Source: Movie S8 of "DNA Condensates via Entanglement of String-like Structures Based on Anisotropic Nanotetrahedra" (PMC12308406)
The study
The authors build condensates from synthetic tetrahedron-shaped DNA nanostructures (Tetra-motifs) joined by DNA linkers, and compare their physical properties under three conditions: long-sticky-end linkers (L-linkers) without ligation, L-linkers with ligation, and L-linkers plus short-sticky-end linkers (S-linkers) with ligation. No cells are present.

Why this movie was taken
It shows condensate particles carried by spontaneous capillary flow through three parallel open microchannels containing hydrodynamic traps designed for 10 µm particles. If this is S8, the sample is Tetra-motifs + L-linkers, ligated, without S-linkers. Diluted sample was placed on a drop section and entered the channels by itself. Imaging was by spinning-disk confocal with a 473 nm laser; bright objects are fluorescent DNA condensate (FAM-labelled DNA is described for the confocal work). Single greyscale view; the white bar at lower right is a scale bar of unstated length. No clock is printed; frame interval not given.

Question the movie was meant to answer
How do condensate particles of this type behave when the flow carries them to the traps?

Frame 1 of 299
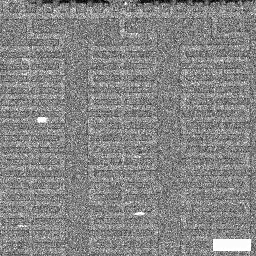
The condensates here are cell-free networks of tetrahedral DNA motifs, crosslinked where linker sticky ends base-pair with motif ends. Unligated, such pairs can break and re-form, so the network can rearrange under load; ligase seals the backbone nicks and should make many crosslinks effectively permanent. If this is the ligated L-linker sample, as the file order suggests, I would expect a gel that deforms elastically rather than flowing, though this frame cannot test that.

Capillarity draws the diluted suspension through three parallel channels. In a typical hydrodynamic trap, flow through a narrow gap draws a particle in, and a particle that plugs it diverts later flow around the site. Whether a condensate lodges, squeezes through, breaks or bypasses therefore depends on its size, stiffness and cohesion relative to a trap built for 10 µm particles.

At the start, the channels are almost empty of condensate: one outer channel holds a compact bright particle and a fainter sliver, and the middle channel an elongated one, while the third shows no clear particle above the noise. The elongation could mean stretching or confinement in a trap, but motion during the scan would look similar. One frame cannot show which particles are held and which are drifting, nor the flow direction.

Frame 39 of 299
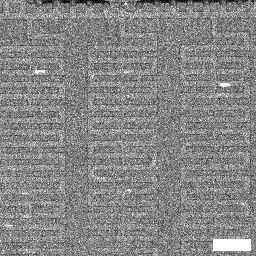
The flow is carrying condensates through the device without any lasting capture, and its direction is now clear. A bright streak appears in the feed channel along the top, then probably the same particle enters the previously empty third channel and works its way down. In the first channel, one condensate can be followed fold by fold until it leaves the view. It alternates: it slips through a gap on the central trap line, which cuts off one side loop, then rides the opposite loop around its outer turn, and is drawn into the next gap but one. Probably it emerges moving away from the following gap and so misses it.

That condensate becomes a bent thread in each gap and is compact again a frame or so later, which suggests flow draws a deformable body through. About ten folds down, one loop has no gap; there it stretches and travels several times faster, because the whole channel flow must take that route. Motion during exposure could produce much of that stretch. Faint threads run straight down the central line at two to three folds per frame. The elongated particle of the first frame has also flowed away. Whether the recovery is elastic recoil remains untested.

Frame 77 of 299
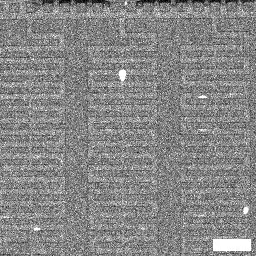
Condensates keep deforming through the traps without being held, and they recover afterwards. In the third channel, one condensate bends or stands upright in every second gap, is compact again one fold on, and takes the outer loop in between. About ten folds down it enters the loop that has no gap, stretches along it and curls around its turn, then drops through two gaps in succession as a thread and ends as a compact oval at an outer turn. The hook at that loop follows the curve of the turn, and blur from its faster travel there could exaggerate it. Recovery without visible loss of material fits an elastic, crosslinked network, though liquid surface tension could also round a particle.

A larger condensate has entered the middle channel after a bright streak crossed the feed. It stands across the first gap for about two frames, moves out into a loop, and is now back at the trap line as a teardrop tapering downstream, being drawn into its next gap. It nearly fills the channel width and needs about twice as many frames per loop as the third-channel condensate, perhaps because it rubs the walls or obstructs flow.

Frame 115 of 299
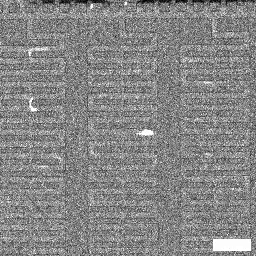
The traps still do not hold the condensates, and the large one in the middle channel now shows how it gets past. It repeats one cycle of about fifteen frames: it enters a gap wedge-shaped, stands across it for about two frames, emerges compact in the next fold, then rounds an outer turn to the next gap. It now lies just beyond a gap as a broad body with a thin tail. That tail is probably a small, faint condensate that came up behind: it follows around the same loop, passes the gap after the large one is clear, sits visibly separate behind it, then closes up end to end. The tail is therefore not evidence that the gap pulled material out of the large body, and contact does not show bonding.

The large condensate still advances only about half as fast as the smaller third-channel one. In the first channel, a new arrival changes from a short streak to a curved thread spanning adjacent folds, while another bends from a fold into the central line. Their curvature follows the route through the gaps, favouring real deformation, although blur along that route remains possible. One bright spot stays fixed at the inlet edge, perhaps stuck material, but outside the traps.

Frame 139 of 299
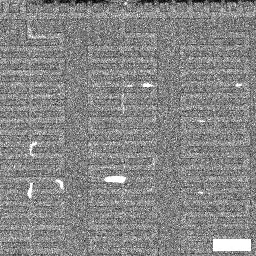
The large middle-channel condensate keeps recovering its shape after each gap, supporting a cohesive network. The thin tail, probably a small follower in contact, is lost in its outline at the outer turn, and the body reads as a compact oval. It stands across the central trap line for about two frames, rounds up again and bends at the next outer turn. It then enters the one loop that has no gap. There it suddenly travels at least three times faster and is imaged nearly twice as long, curling round the far turn and coming back stretched toward the trap line. With no gap to divert it, the whole channel flow carries the condensate, whereas gaps elsewhere take much of the flow. Blur from the higher speed could account for most of that length, so this stretch says little about stiffness.

Two smaller first-channel condensates alternate between ovals in the folds and hooks at the trap line, completing each cycle more than twice as fast as the large one. A later arrival overtakes both as a spindle on the central line, moving nearly two folds per frame because flow pulls it directly through successive gaps instead of around the loops, except in the gapless loop. No trap holds a condensate for long.

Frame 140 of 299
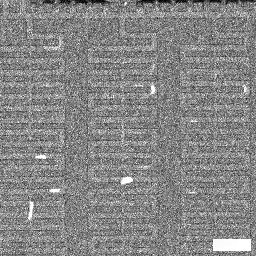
The large middle-channel condensate slows and shortens within a single frame interval as it leaves the gapless loop and reaches the trap line, where gaps again divert much of the flow. It shortens by almost half, its rear advancing more than twice as far as its front. It is now a wedge with one trailing corner at that line, probably tugged by side flow into the gap, but the main flow carries it past. Its imaged area falls by half as well, which shape change alone would not explain, so much of its earlier length was probably blur from fast travel. Some real stretch in the fast loop may have relaxed too, but this frame pair cannot measure recoil.

In the first channel, a hooked condensate at the trap line becomes a compact oval in the next fold, and one bent round an outer turn straightens. These changes happen at bends and gaps and fit soft bodies that follow the local flow. The spindle on the central line stays there, lengthens and moves ahead of both, strengthening the idea that it passes directly through successive gaps while the others take the loops. Elastic recoil and liquid rounding remain hard to separate.

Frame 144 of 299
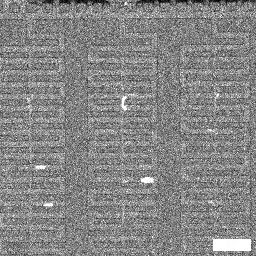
The condensates bend most sharply at the trap gaps and are compact again within one frame interval. A first-channel oval becomes a thin hook at the trap line, then is compact in the next fold, having skipped the side loop. The other oval takes an outer turn and stays compact. A recent middle-channel arrival now forms a similar hook across two folds; the faint tail behind it looks like a smaller follower. Because much of the bending appears locally at gaps, real squeezing is more likely than blur alone, though liquid rounding could still mimic elastic recoil.

The large condensate loses its wedge corner and glides along its fold as an oval, at little more than half the arrival's pace in the same channel. This fits its size as the cause, probably through wall drag, since it nearly fills the channel. The spindle leaves the view along the central line, confirming the direct route, and a fainter one follows that line upstream. No trap holds anything.

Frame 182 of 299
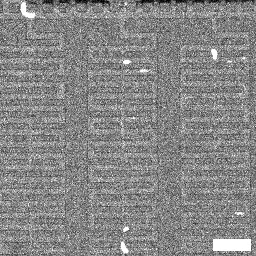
Size and route are setting how fast condensates travel, and a large condensate is now held in a gap. This one entered the third channel along the feed, reached the first gap and has stood upright across its mouth for the last six frames with almost no advance, while smaller condensates keep moving. The hold shows real confinement of a body too large to slip through, although it may still be temporary.

The large middle-channel condensate instead passes each gap in about two frames, forming a wedge, rounding up and bending at the outer turns; it now stands across another. It advances only about half as far as the smaller one behind, which nearly catches it. That smaller condensate lengthens as it enters the gapless loop, where the whole flow speeds it up, and is compact again after the next gap; blur probably explains much of that length.

In the first channel, thin threads on the central line advance roughly six times faster than the smaller middle-channel condensate, because they slip straight through successive gaps and avoid most loops. Supply also rises: two small condensates start down the middle channel and a large one bends into the feed at the inlet, probably shaped by the turning flow.

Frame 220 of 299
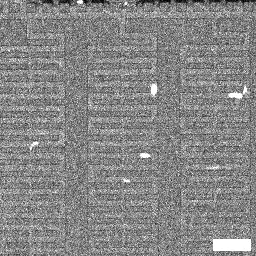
The traps now hold the large condensates for a while and then let them go. In the third channel, the large one stays upright across the first gap for about sixteen frames in all before it bends out into the next fold; it crosses the following gap in about three. The newly arrived large one in the middle channel, probably the one that bent at the inlet, is held about nine frames in its first gap and seven in its second. Both stay upright and nearly motionless there, so blur cannot explain the shape, and both are compact ovals in the fold right after release. Slow yielding of a soft network under pressure would fit. Smaller condensates in the same channels keep moving, so the drive has not stopped. A similarly sized condensate passed that first middle-channel gap earlier in about two frames, so hold time does not depend on projected size alone; thickness, stiffness or local pressure may differ.

The holds explain why the middle large condensate advances only about half as fast as the two small ones ahead, of which the smaller leads. A later, smaller third-channel arrival catches the large one until the two nearly touch. A first-channel condensate is compact, then hooked at the trap line, and advances roughly three times faster than the large ones.

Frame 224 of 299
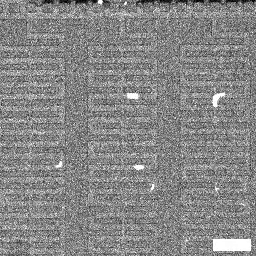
In the third channel, two condensates come into contact under flow and enter a trap as one outline. The smaller condensate closes on the rear of the large one in the fold leading to the gap, and the two are no longer resolved apart. The leading end then enters the gap while the narrower rear stays in the fold, so the joined outline bends into a hook. Its uneven, tapered form shows two bodies end to end rather than one rounded drop. Simple contact in a narrow channel would look like this, so adhesion through unpaired sticky ends is only a possibility, and nothing here tests it.

In the middle channel, the large condensate rounds an outer turn and stays compact along the next fold, travelling at roughly four-fifths the pace of the two smaller ones. Its much larger lag over longer runs therefore arises mostly while it is held at gaps. The first-channel hook recovers immediately beyond its gap, then bends at an outer turn. No trap retains a condensate here.

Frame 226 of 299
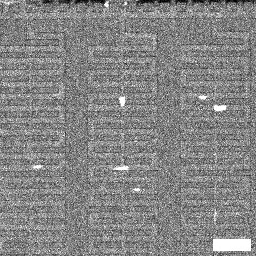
The joined pair in the third channel comes apart at the trap, so contact did not become a lasting bond. The large condensate passes through the gap while the smaller one stays in the upstream fold; a narrow bridge links them for one frame, then each is a separate compact oval, the smaller continuing toward the loop. The gap flow and loop flow pulled them in different directions, and whatever joined them, mere contact or a few sticky-end pairs, failed within two frames. One condensate tearing at a neck would look similar, but two were seen meeting just before.

In the middle channel, the large condensate tips toward the gap, then stands across it, drawn in by the side flow. The smaller one below lengthens by about half as it enters the loop that has no gap, where the full channel flow speeds it up; blur probably adds to that length. The smallest straightens after its turn. A faint third-channel thread runs straight down the central line. Nothing is retained.

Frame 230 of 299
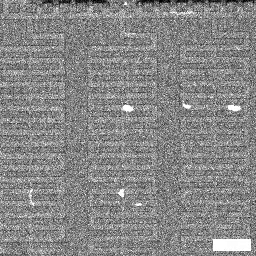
The large middle-channel condensate is held in a trap gap for about four frames, then is pushed through. It stays upright across the gap while barely advancing, bulges out on the downstream side as a teardrop, and is a compact oval in the next fold by now. Its upright shape while almost stationary cannot be motion blur, so the gap really squeezes it. The probable sequence is slow yielding of a soft network under pressure, then rapid recoil, though liquid rounding remains possible. This hold is shorter than its two earlier ones, and such delays account for most of the large condensates' lag.

Smaller condensates are not delayed. The smallest bends and straightens as it moves on. Its neighbour runs quickly round the gapless loop, stretched along it, then enters the central line and is now a spindle in a gap. The separated third-channel pair stays apart, the smaller rounding the outer turn while the larger creeps along its fold.

At the inlet, a condensate bends into the feed, followed by two streaks, one down the middle channel and one along the feed. The dividing flow may have torn it, but two separate arrivals could look the same.

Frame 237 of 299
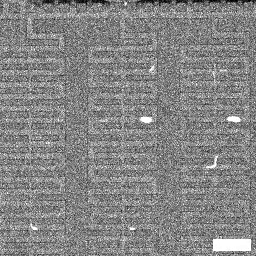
The condensates now pass one another by switching routes, so size alone does not set their speed. In the third channel, the separated smaller condensate comes back from its outer turn as an oval, tips into a gap, and then runs down the central line as a thin thread. It overtakes the large one and ends about four folds ahead, hooked out of the line at the entrance to the gapless loop. The large condensate rounds its turn, staying compact, and gains only one fold. In the middle channel, the condensate that was a spindle at the trap line likewise goes straight through successive gaps, about one fold per frame, and leaves the view ahead of the smallest, which takes a loop.

A condensate probably follows whichever stream its leading edge meets at each gap, with size affecting how easily it enters: a large one emerges already pointing along the fold and misses the next gap, whereas a thin one can drop straight on. The thread stays elongated between closely spaced gaps, perhaps because it has little time to recoil, although blur could lengthen it. The large middle-channel condensate takes its loop without visible damage after its hold. No trap retains anything.

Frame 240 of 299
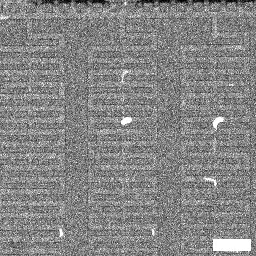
The large condensates are now drawn into gaps, while smaller ones pass around or straight through. In the third channel, the large condensate glides back from its loop, then its leading end bends into the gap and narrows to a tip, its rear still in the fold. A faint thread crossed that gap just before, so the thin line briefly beside the large condensate was probably this separate particle, not material pulled from it. The middle channel's large condensate stays compact along its fold and only now tips a corner toward its gap, with the side flow there presumably turning it.

The overtaking third-channel condensate has no choice of route here: the central line ends at the loop without a gap, so it rounds that loop and now bends into the next gap. It travels about four times as fast as the large one, because the whole channel flow uses this loop, and it stays elongated throughout. Fast flow and blur are enough to explain that, so it says nothing about slow recoil. Smaller first- and middle-channel condensates stay compact in folds and bend at turns or gaps. The traps still retain none.

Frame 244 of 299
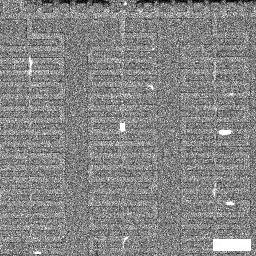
The large middle-channel condensate is held in its gap again. Having tipped in, it stands upright across it for four frames, barely advancing, and is still held now. Smaller condensates upstream and downstream keep moving, so flow presumably still gets past, through the side loop, as a trap should allow. The hold so far matches its previous one and is shorter than its stays in the first two gaps of this channel, so it is not yet lasting retention.

The third-channel large condensate instead squeezes through in about two frames. It bends into the gap, pushes its leading end into the next fold, then pulls its rear free as a short bar, with no visible fragment. Small differences in size, entry angle or driving pressure could explain the contrast.

The overtaking third-channel condensate drops from the gapless loop through a gap, then slows about threefold and becomes compact once gaps beside its path again take much of the flow. Its earlier elongation was therefore probably fast-flow stretching plus blur. Fainter, faster condensates still look threadlike, where blur probably contributes strongly.

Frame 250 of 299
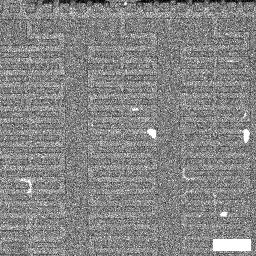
The condensate held in the middle channel has been released, so this hold was also temporary. It leaves the gap with a tilted corner, becomes an oval in the next fold within two frames, then glides steadily until it bends at the outer turn. Brisk motion straight after release supports the gap, rather than fold-wall drag alone, as the main cause of its delay. A smaller condensate behind it hooks through another gap in about one frame and recovers. No fragments are obvious, fitting a cohesive network, although liquid rounding remains possible.

In the third channel, the large condensate keeps to its loop, bending only at the turn, at about half the pace of the smaller one downstream, which rounds its own turn and stays compact. A first-channel thread runs through successive gaps at roughly two folds per frame, rounds the loop that has no gap at about the same speed, and hooks back into the trap line. Since a particle in the gapless loop must carry the full channel flow, the similar speed suggests that the central line normally takes a large share of it. No trap now holds a condensate.

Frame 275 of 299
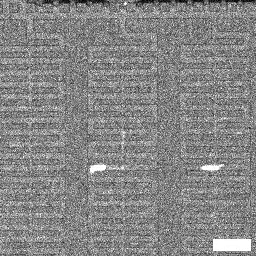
The two large condensates, in separate channels, now behave almost identically, advancing about three folds each. Both come off an outer turn as ovals and stand upright in the matching gap, the middle one for about five frames and the third-channel one for about three; both are compact one fold beyond, then bend at the next turn. Channel geometry thus sets the route for similar bodies, alternating a gap with a loop. Neither leaves obvious fragments.

A smaller condensate catches each from behind. The followers are separate bodies until after the last turn, then lie against or close behind the large ones like tails, which shows contact rather than bonding. Both large bodies now lengthen as they enter the loop that has no gap, where the full flow speeds them up; blur probably adds to this. The middle one has reached the far end of that loop with its follower strung out behind, while a faint thread runs down the trap line above; the third-channel one lies along the loop's first fold.

The small leading condensates have left the view and few bright arrivals replace them, so supply is falling.

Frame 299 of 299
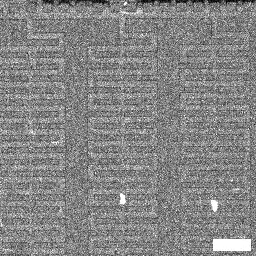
The large condensates end the movie pressed into trap gaps. After the gapless loop, where both curl round the far turn and then shorten again as they leave, their routes diverge. The middle-channel one passes the next gap by, rounds the outer turn and then stands upright in the gap after it, barely advancing over the last nine frames, while the third-channel one keeps moving. This equals its longest earlier hold, but all of those ended in release, so lasting retention is unproven. Its sustained upright shape without travel again shows real deformation rather than blur.

The third-channel condensate squeezes through the gap that the other bypassed, in about four frames. That puts it in step with the opposite loop: it bypasses the gap where the middle one is held, rounds that loop and is now narrowing into the gap below. Similar particles therefore need not share a route; small differences in shape or entry probably decide.

Both bodies quickly lose their tails, and in the middle channel a thread appears beyond the gap as the body stays in its fold. This suggests a follower parting rather than lasting adhesion, though shed material is possible. Faint streaks still enter the feed, so supply continues. Overall, the condensates deform, recover and pass the traps, sometimes after a hold.

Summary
Capillary flow carries DNA condensates, tetrahedral motifs joined by base-paired linkers, through winding channels with a trap gap at almost every fold. Flow divides at each gap between a direct path and a side loop; one loop about ten folds down has no gap, so all the flow goes round it. No clock or frame interval is given, so times are frame numbers. By 39–77, condensates bend through one gap, ride the opposite loop and become compact. Thin ones run straight down the central line. The first large condensate (60–182) passes each gap in about two frames. It looks stretched at 137–139, but in the fast gapless loop, where blur is strong. Later large ones are held: about sixteen frames in the third channel (177–192), and about nine (189–197), seven (208–214), four (226–229), four (241–244) and five (257–261) in the middle channel. All those holds end in release. In 221–226, two third-channel condensates touch, then part at a gap. At 299 the middle-channel one has stood in a gap for nine frames, unresolved. Repeated recovery without obvious fragments suggests a soft, cohesive material, though liquid rounding remains possible.

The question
In this movie condensates deform and pass, or take the loop; none is seen to be trapped for good. Small ones become hooks in gaps and recover in about a frame. Large ones stand upright in the gap for two to sixteen frames, then come out compact. Their upright shape while nearly stationary is real deformation; elongation in the gapless loop (68–70, 137–139, 226–229, 238–240, 274–278) may be mostly blur. Two companion recordings of the same device, whose samples are inferred only from file order, give a scale. In the preceding one condensates also pass, with the longest stays around a dozen frames; in the following one several lodge in gaps and stay for a hundred frames or more, one for the whole recording. This movie therefore behaves like a soft sample that traps delay but do not retain. If the order follows the stated conditions, ligated L-linkers alone would not give lasting capture, and adding S-linkers would; differences in size or flow between recordings could also contribute.

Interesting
1. Hold time varies without a steady trend: 9, 7, 4, 4, 5 and at least 9 frames for one condensate, and about 16, 3, 2, 2 and 3 for its third-channel counterpart, while an earlier condensate of similar projected size passed the same first middle-channel gap in two frames instead of nine. The times are well supported, the cause is not: thickness, stiffness, entry angle and local pressure are candidates. The longest completed hold of each later condensate is in its first gap, so a first squeeze might loosen or reshape the network. Repeated passage of one condensate through identical gaps at fixed pressure would test this.

2. Condensates in contact form one outline and then separate (221–226), and followers close up behind large ones at 112–115 and 270–274. This could mean that few sticky ends remain free at the surface, but simple crowding explains the contact. I am moderately sure of the first separation, less of the others. Two-colour condensates, with and without ligation, would reveal adhesion or exchanged material.

3. Large condensates usually alternate gap and loop, while thin ones can drop through gap after gap. Similar large ones still diverge after 275. The alternation is clear; that the exit direction from one gap makes a body miss the next is a guess. The gapless loop is a useful internal control, because speeds there, at least three times those of the large condensates elsewhere, suggest that gaps normally carry much of the flow. Faster imaging beside rigid beads would separate true stretch from blur.

